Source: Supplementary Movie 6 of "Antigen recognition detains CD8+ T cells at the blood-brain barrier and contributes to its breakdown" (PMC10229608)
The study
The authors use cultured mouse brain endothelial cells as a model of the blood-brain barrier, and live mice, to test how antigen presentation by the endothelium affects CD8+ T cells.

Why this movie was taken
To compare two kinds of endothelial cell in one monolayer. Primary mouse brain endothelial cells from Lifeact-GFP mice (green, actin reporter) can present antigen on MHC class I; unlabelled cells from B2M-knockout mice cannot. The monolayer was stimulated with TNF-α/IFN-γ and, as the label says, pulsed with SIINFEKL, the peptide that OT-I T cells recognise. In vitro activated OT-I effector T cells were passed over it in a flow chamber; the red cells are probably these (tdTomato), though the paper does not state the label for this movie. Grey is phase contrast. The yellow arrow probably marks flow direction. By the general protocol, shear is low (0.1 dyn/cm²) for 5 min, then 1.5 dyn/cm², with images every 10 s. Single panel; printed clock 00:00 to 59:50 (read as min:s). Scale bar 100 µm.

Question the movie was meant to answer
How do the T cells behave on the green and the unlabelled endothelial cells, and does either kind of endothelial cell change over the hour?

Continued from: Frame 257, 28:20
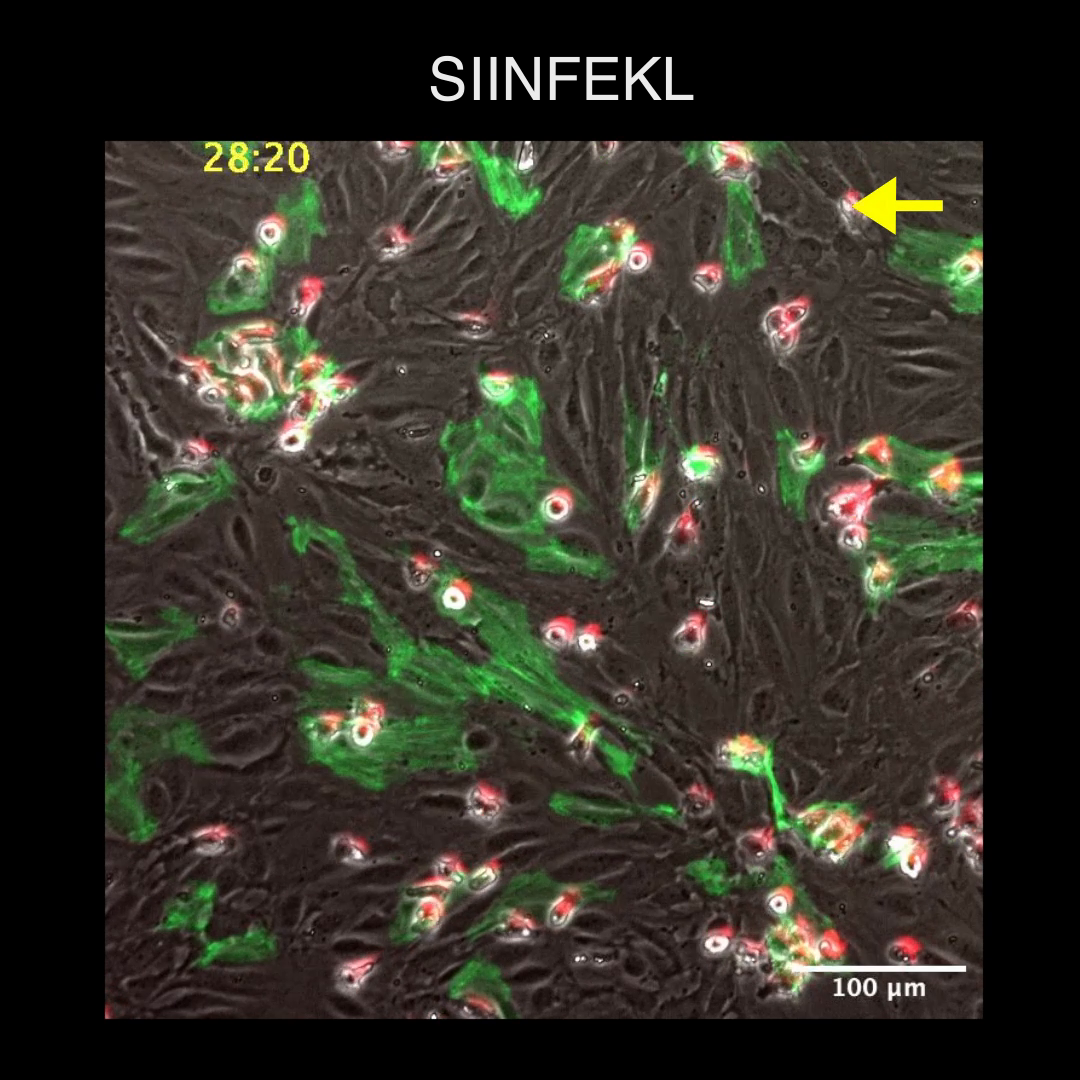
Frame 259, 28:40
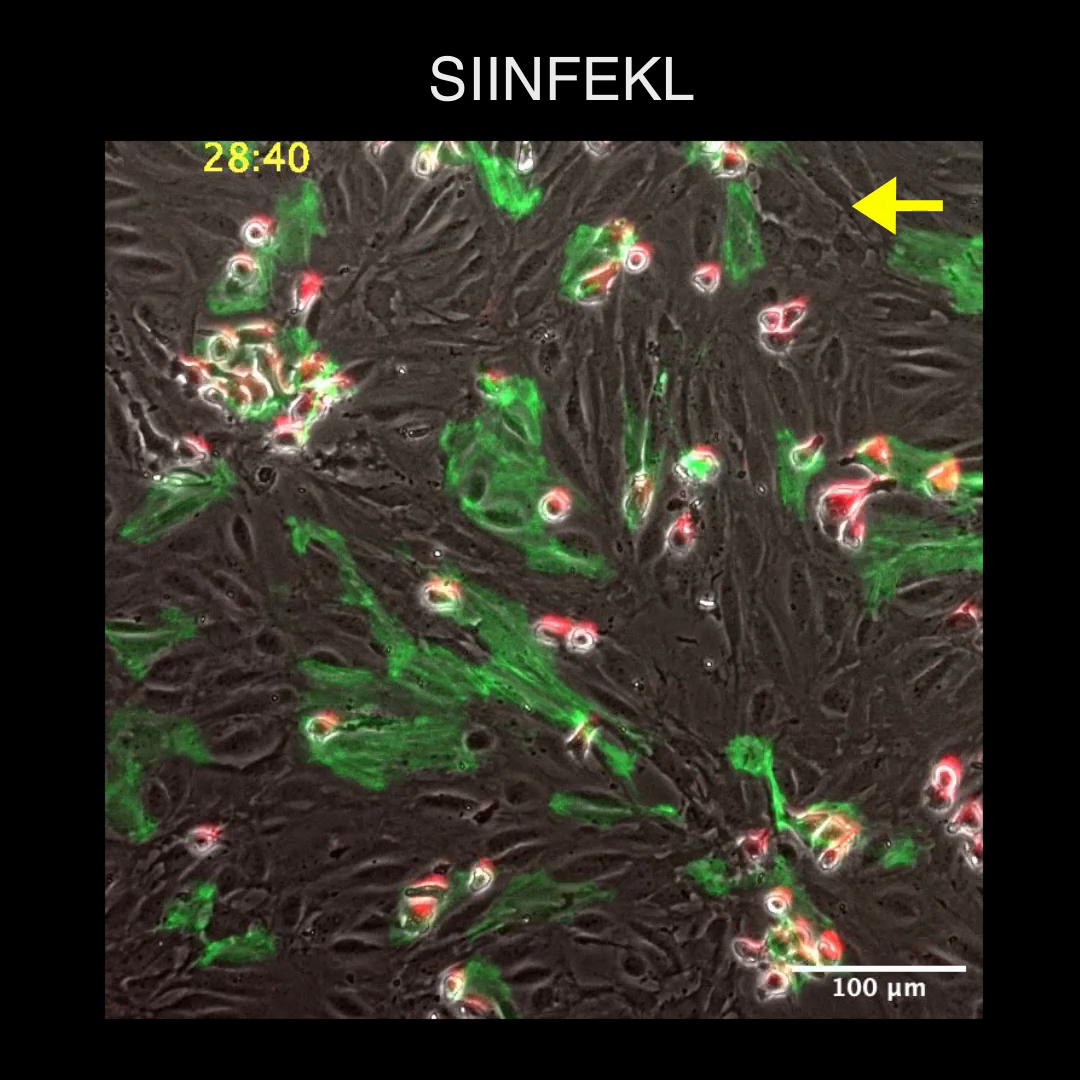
A second abrupt detachment tests T cell anchorage, and antigen again fails to guarantee it. Between 28:20 and 28:30 about twenty T cells vanish, roughly two-thirds of them from knockout endothelium, but Lifeact-GFP cells lose them too: the broad lower island keeps one of three, and a spread GFP cell below loses both. No comparable wave follows by 28:40, so a sudden shear change or a recording gap fits better than crawling. The repeat strengthens the flow explanation for 21:40, although halos also change, suggesting refocusing. Crowded GFP cells keep most of their T cells, but so do a triplet and a pair over knockout cells, so integrin bonds or mutual contact may suffice.

A few T cells over knockout cells leave phase-dark, halo-free shapes with little tdTomato at the same spots. These could be flattened cells or parts lodged within or beneath the monolayer; their height cannot be told.

The losses uncover the endothelium. The stalked ring cell, which carried a T cell for about 15 min, has the same disc and stalk as at the start, and its small neighbour is again a flat patch, so neither contracted under its T cell. The contracted ball stays attached. Other exposed GFP cells remain spread, and most knockout cells stay flat.

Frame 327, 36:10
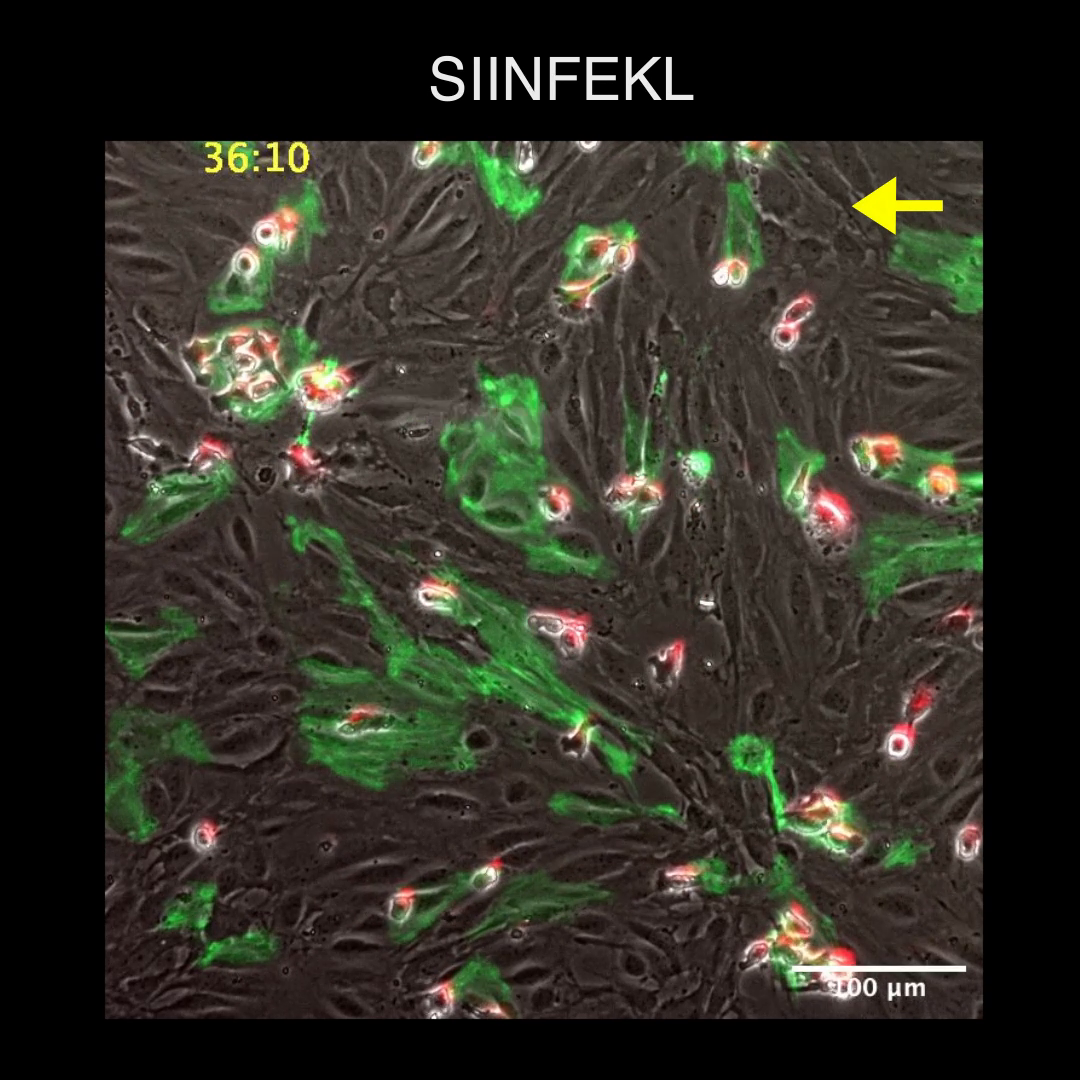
Contraction continues in cells that had already begun, while T cells leave a spent target and engage another. In the large cluster, the upstream-side GFP cell shrinks further, from about 620 µm² at 28:40 to 470 µm² at 36:10, and forms a compact mass still trailing its thin Lifeact strand towards another T cell. This fits actomyosin retraction with residual adhesion, possibly after perforin/granzyme attack; no abrupt GFP loss shows lysis. The neighbouring large GFP cell in the same island carries many T cells yet keeps its rounded outline.

A T cell slides off the contracted Lifeact ball and settles by 35:00–36:10 on the narrow neighbouring GFP cell, about 35 µm away. Effector T cells kill serially in other systems, but one handover does not show killing here. Near the top, a T cell moves about 13 µm upstream from knockout endothelium onto a GFP cell and holds there.

Recognition's outcome remains variable: one T cell crosses about 20 µm of the broad lower GFP island, which stays spread. Over knockout endothelium, another crawls roughly 70 µm across the flow, and the layer behind it stays flat. Near the downstream edge, however, the narrowed unlabelled cell breaks into small compact bodies by 36:10, after T cells move over that site at 30:40–32:20. No third mass detachment is evident.

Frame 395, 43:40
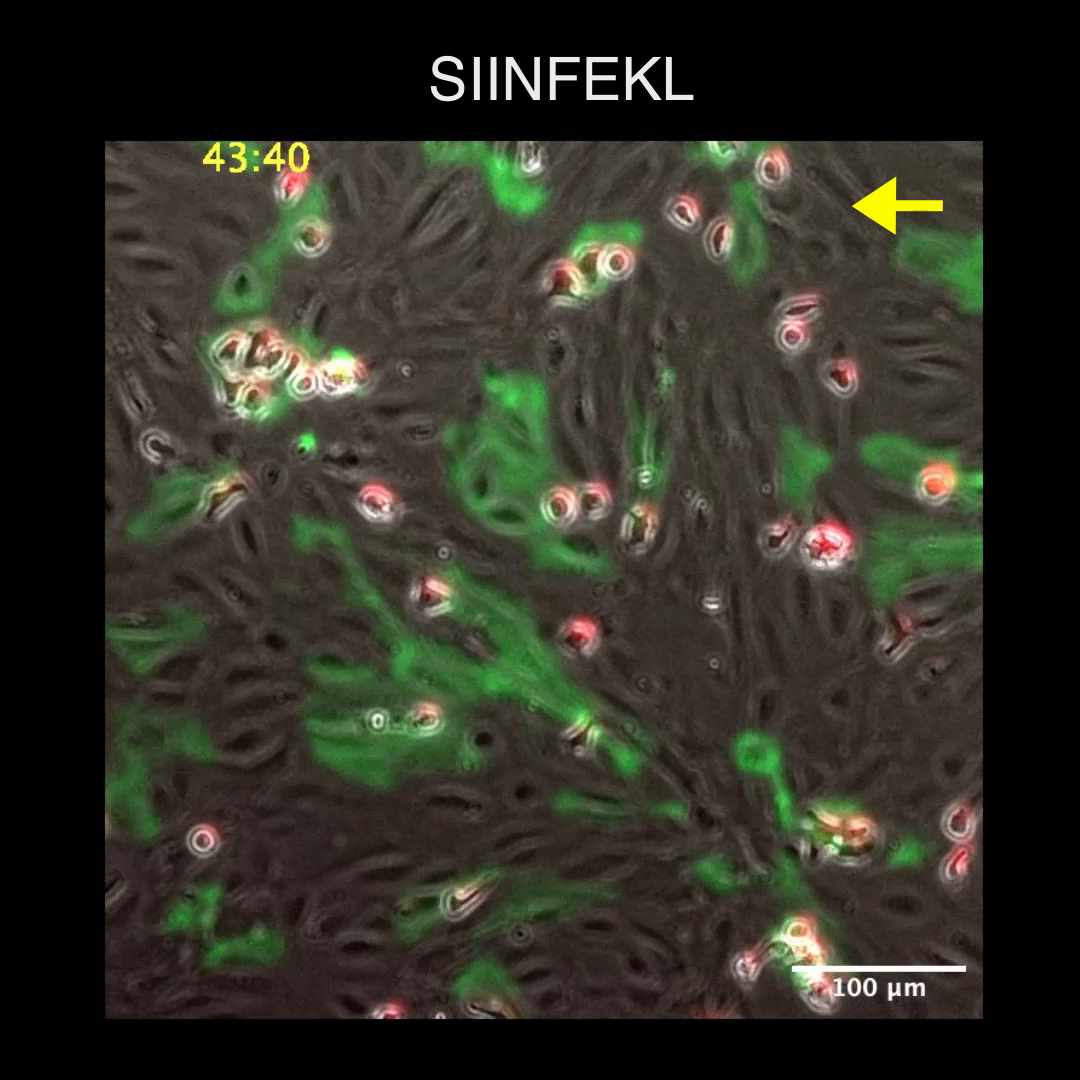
Contraction now ends in loss of an antigen-competent cell. The Lifeact ball keeps its signal to 39:00 and is gone at 39:10, in one 10 s step. About ten T cells disappear in the same step, from both knockout and GFP endothelium, pointing to a third flow-linked detachment. Contraction had probably weakened the ball's adhesions enough for shear to remove it. Perforin/granzyme injury may have come first, but lysis is not shown. Two T cells over knockout endothelium leave phase-dark, faintly tdTomato-positive shapes that persist to about 40:00 and are gone by 41:40, so not every cell that loses its halo is swept away at once.

The contracted cell in the large cluster loses its strand by 41:10, leaving a Lifeact-positive fragment as the associated T cell crawls roughly 45 µm, mainly upstream. Retraction had evidently outlasted part of this tether.

T cells also leave targets without such an outcome: one moves from a GFP cell near the upstream edge onto knockout endothelium, and the GFP cell stays spread. No obvious hole is seen where the ball was, and most knockout cells stay flat under crawlers and where T cells vanish. The final frame is defocused, so softened actin bundles there are not evidence of disassembly.

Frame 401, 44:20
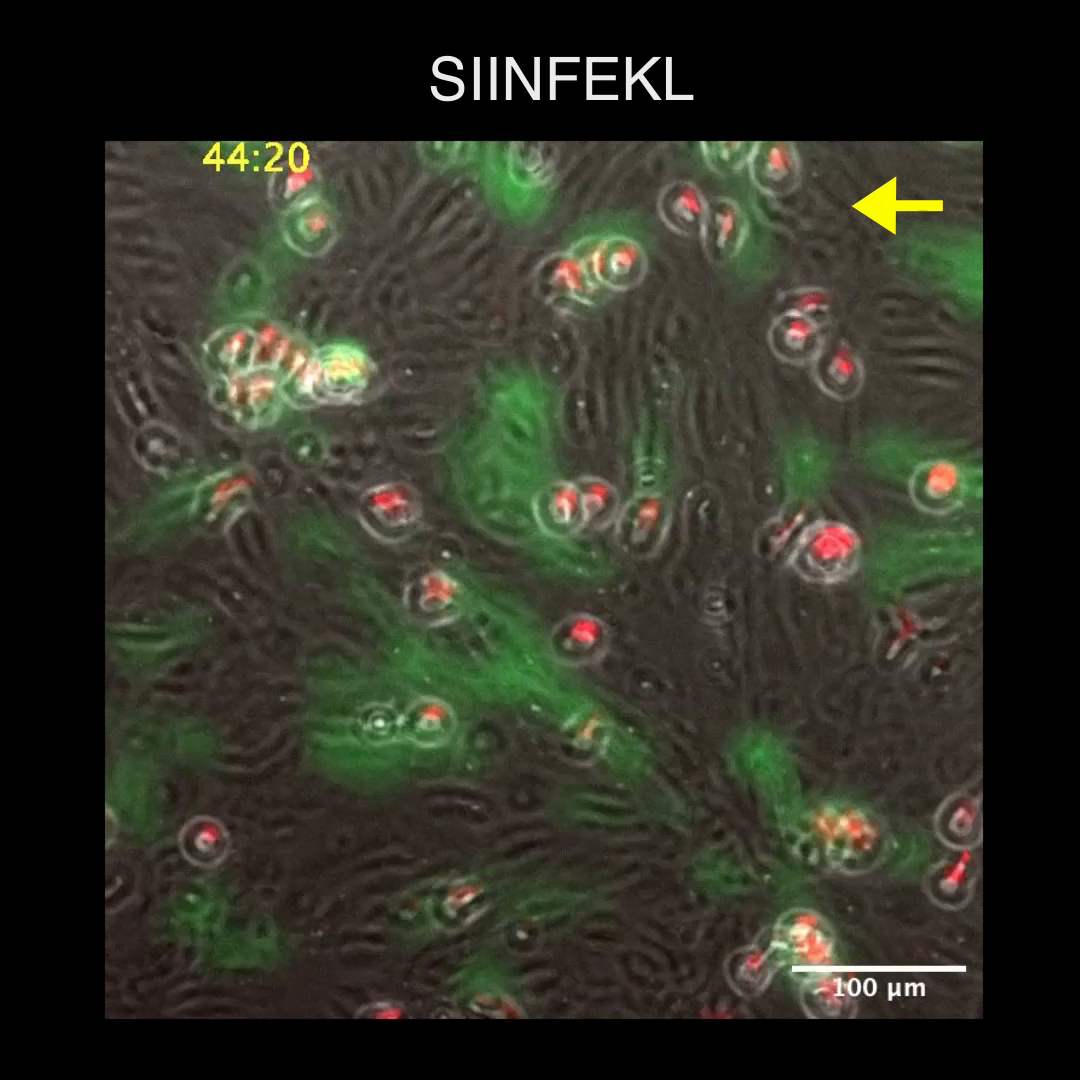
T cells and endothelium largely hold their arrangement over these 40 s, with no new endothelial contraction or loss. One T cell over knockout endothelium, between the large clustered GFP island and the broad ring-patterned one, creeps about 7 µm, mainly upstream. It is already moving before the focus changes, so this is probably slow active crawling. T cells on GFP cells, including the cluster and the crowded lower group, stay engaged.

The abrupt change at 44:20 is a focus shift: tdTomato sharpens while Lifeact bundles blur across the layer, so actin loss cannot be inferred. The two signals focusing at different heights would fit most T cells still lying on the luminal surface, though channel offsets could contribute. A branched, nearly halo-free T cell near the downstream-facing edge of a GFP cell is strongly spread, but its height, and so transmigration, cannot be judged.

This shift changes halos without removing T cells, so refocusing alone does not explain the earlier mass losses, which supports real detachment.

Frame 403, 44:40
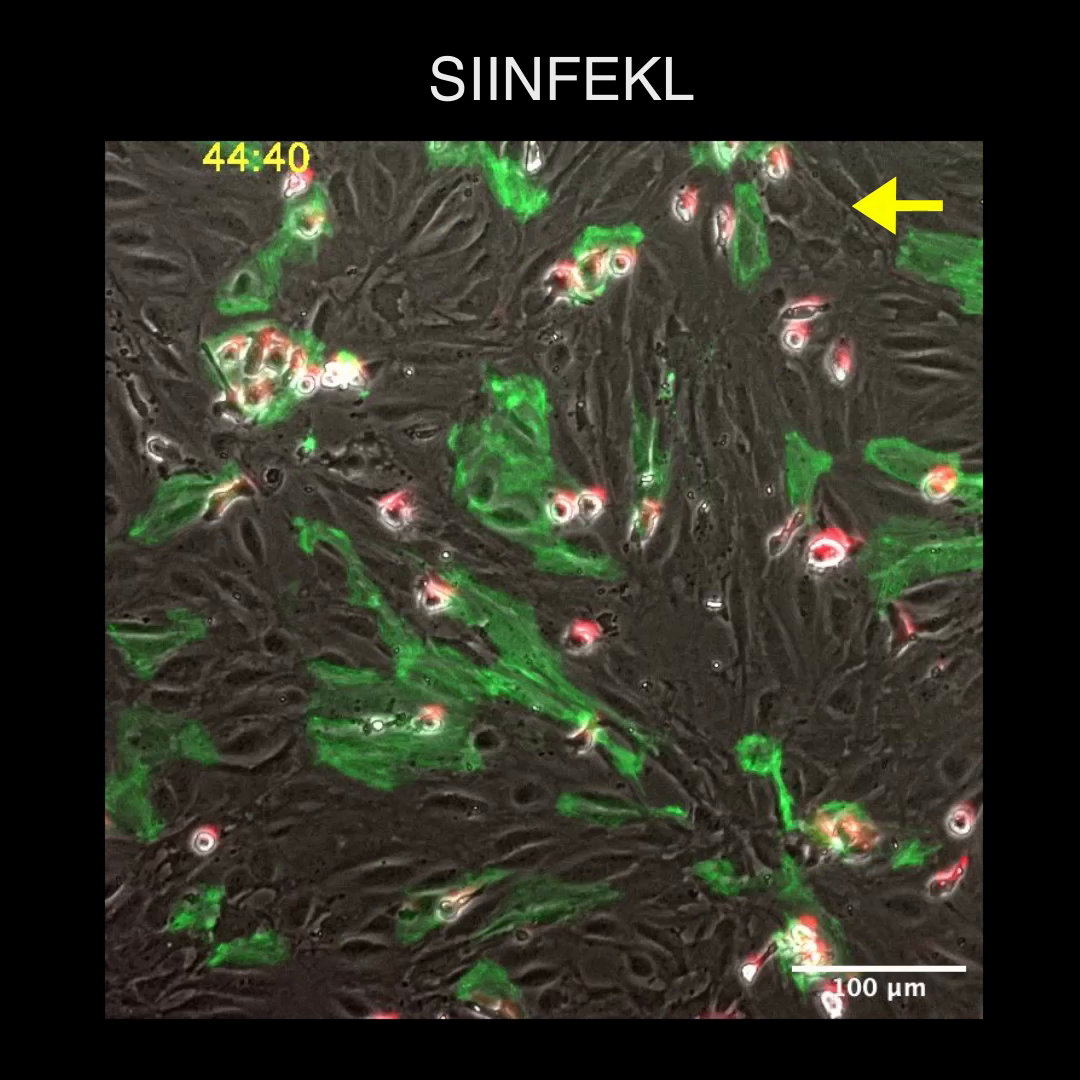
The monolayer and its attached T cells hold their arrangement. With focus restored by 44:30, the spread Lifeact-GFP cells show their outlines and bundles again, so the blur at 44:20 was not actin disassembly. The stalked ring cell in the lower group keeps the disc and stalk it had at the start, despite its earlier T cell contact. The small Lifeact-positive remnant beside the large cluster also persists, and most knockout endothelium stays flat.

No T cell clearly arrives, leaves or crawls far in these 20 s. Several over knockout cells are now visibly elongated or tailed, the polarised form of motile lymphocytes, whereas many in the cluster remain packed on antigen-competent endothelium.

T cell borders and endothelium now look sharp together in phase while tdTomato softens. The earlier height argument for a luminal position therefore looks weak, and a focus offset between channels is the likelier explanation. The T cell at the GFP margin also looks less branched, so 44:20 may have exaggerated its spreading.

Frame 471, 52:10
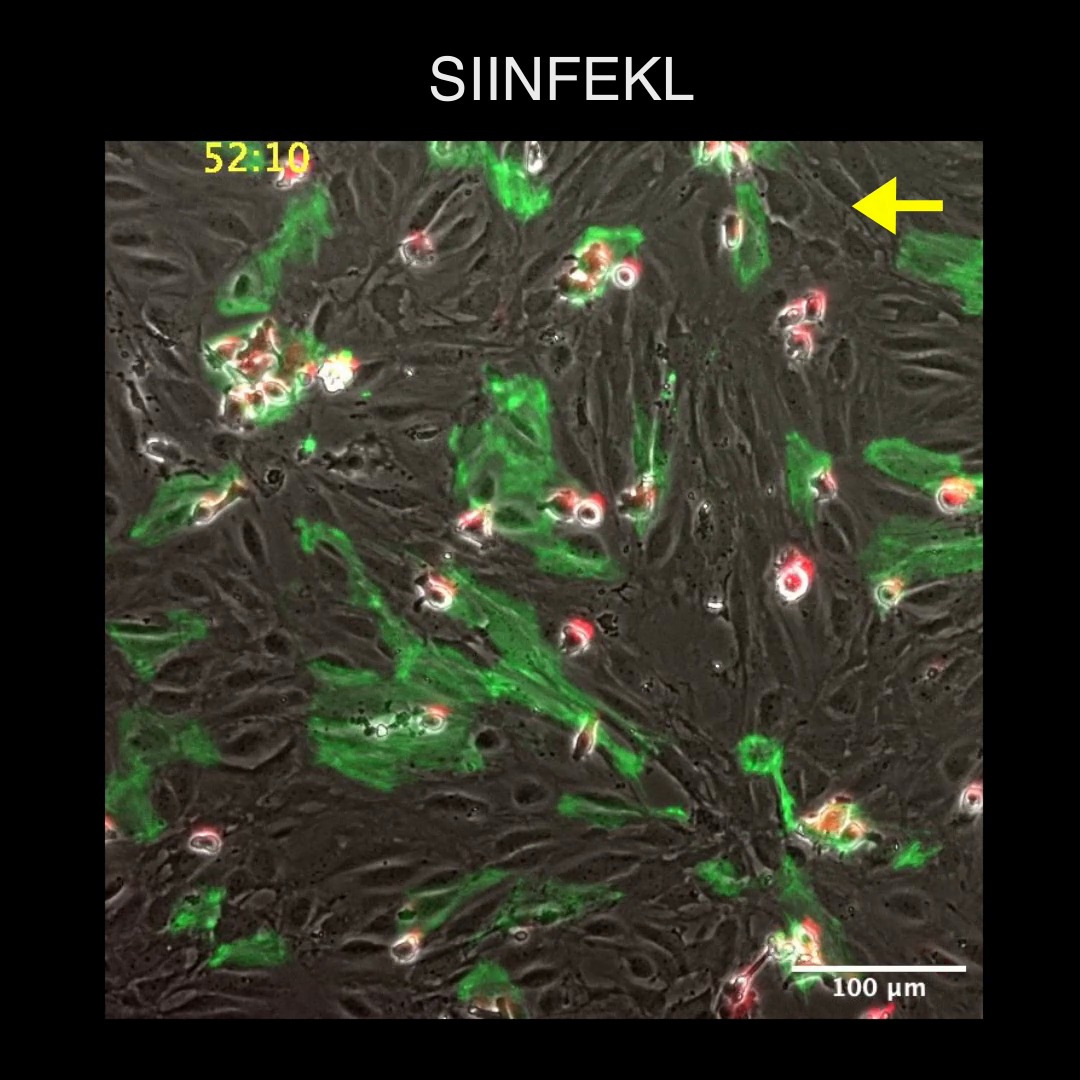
T cells are still redistributing by crawling, with more joining antigen-competent cells than leaving. Two elongated T cells reach separate Lifeact-GFP cells by about 47:10, lose their long shape and remain there. Another stops at a GFP margin from 48:20, and one crawls about 45 µm upstream across knockout endothelium to the ring-patterned GFP island. Migration followed by arrest fits TCR signalling acting as a stop signal.

The signal is leaky, however. One T cell leaves its GFP cell near 48:20 and crawls roughly 60 µm upstream, and another slips off a narrow lower cell; both GFP cells stay spread. A third T cell joins a pair over knockout endothelium by 47:10 and all three remain together, so mutual adhesion can also build clusters.

A different endothelial response appears in a spread lower GFP cell. It lost its T cells in the 28:30 detachment and was still smooth at 44:40, but by 52:10 its Lifeact signal has broken into puncta with phase-bright granules, while its neighbour stays smooth. Fragmentation some 20 min after T cells left suggests delayed injury, perhaps apoptosis, though death is not measured. The ring cell is unchanged, most knockout endothelium stays flat, and there is no mass detachment.

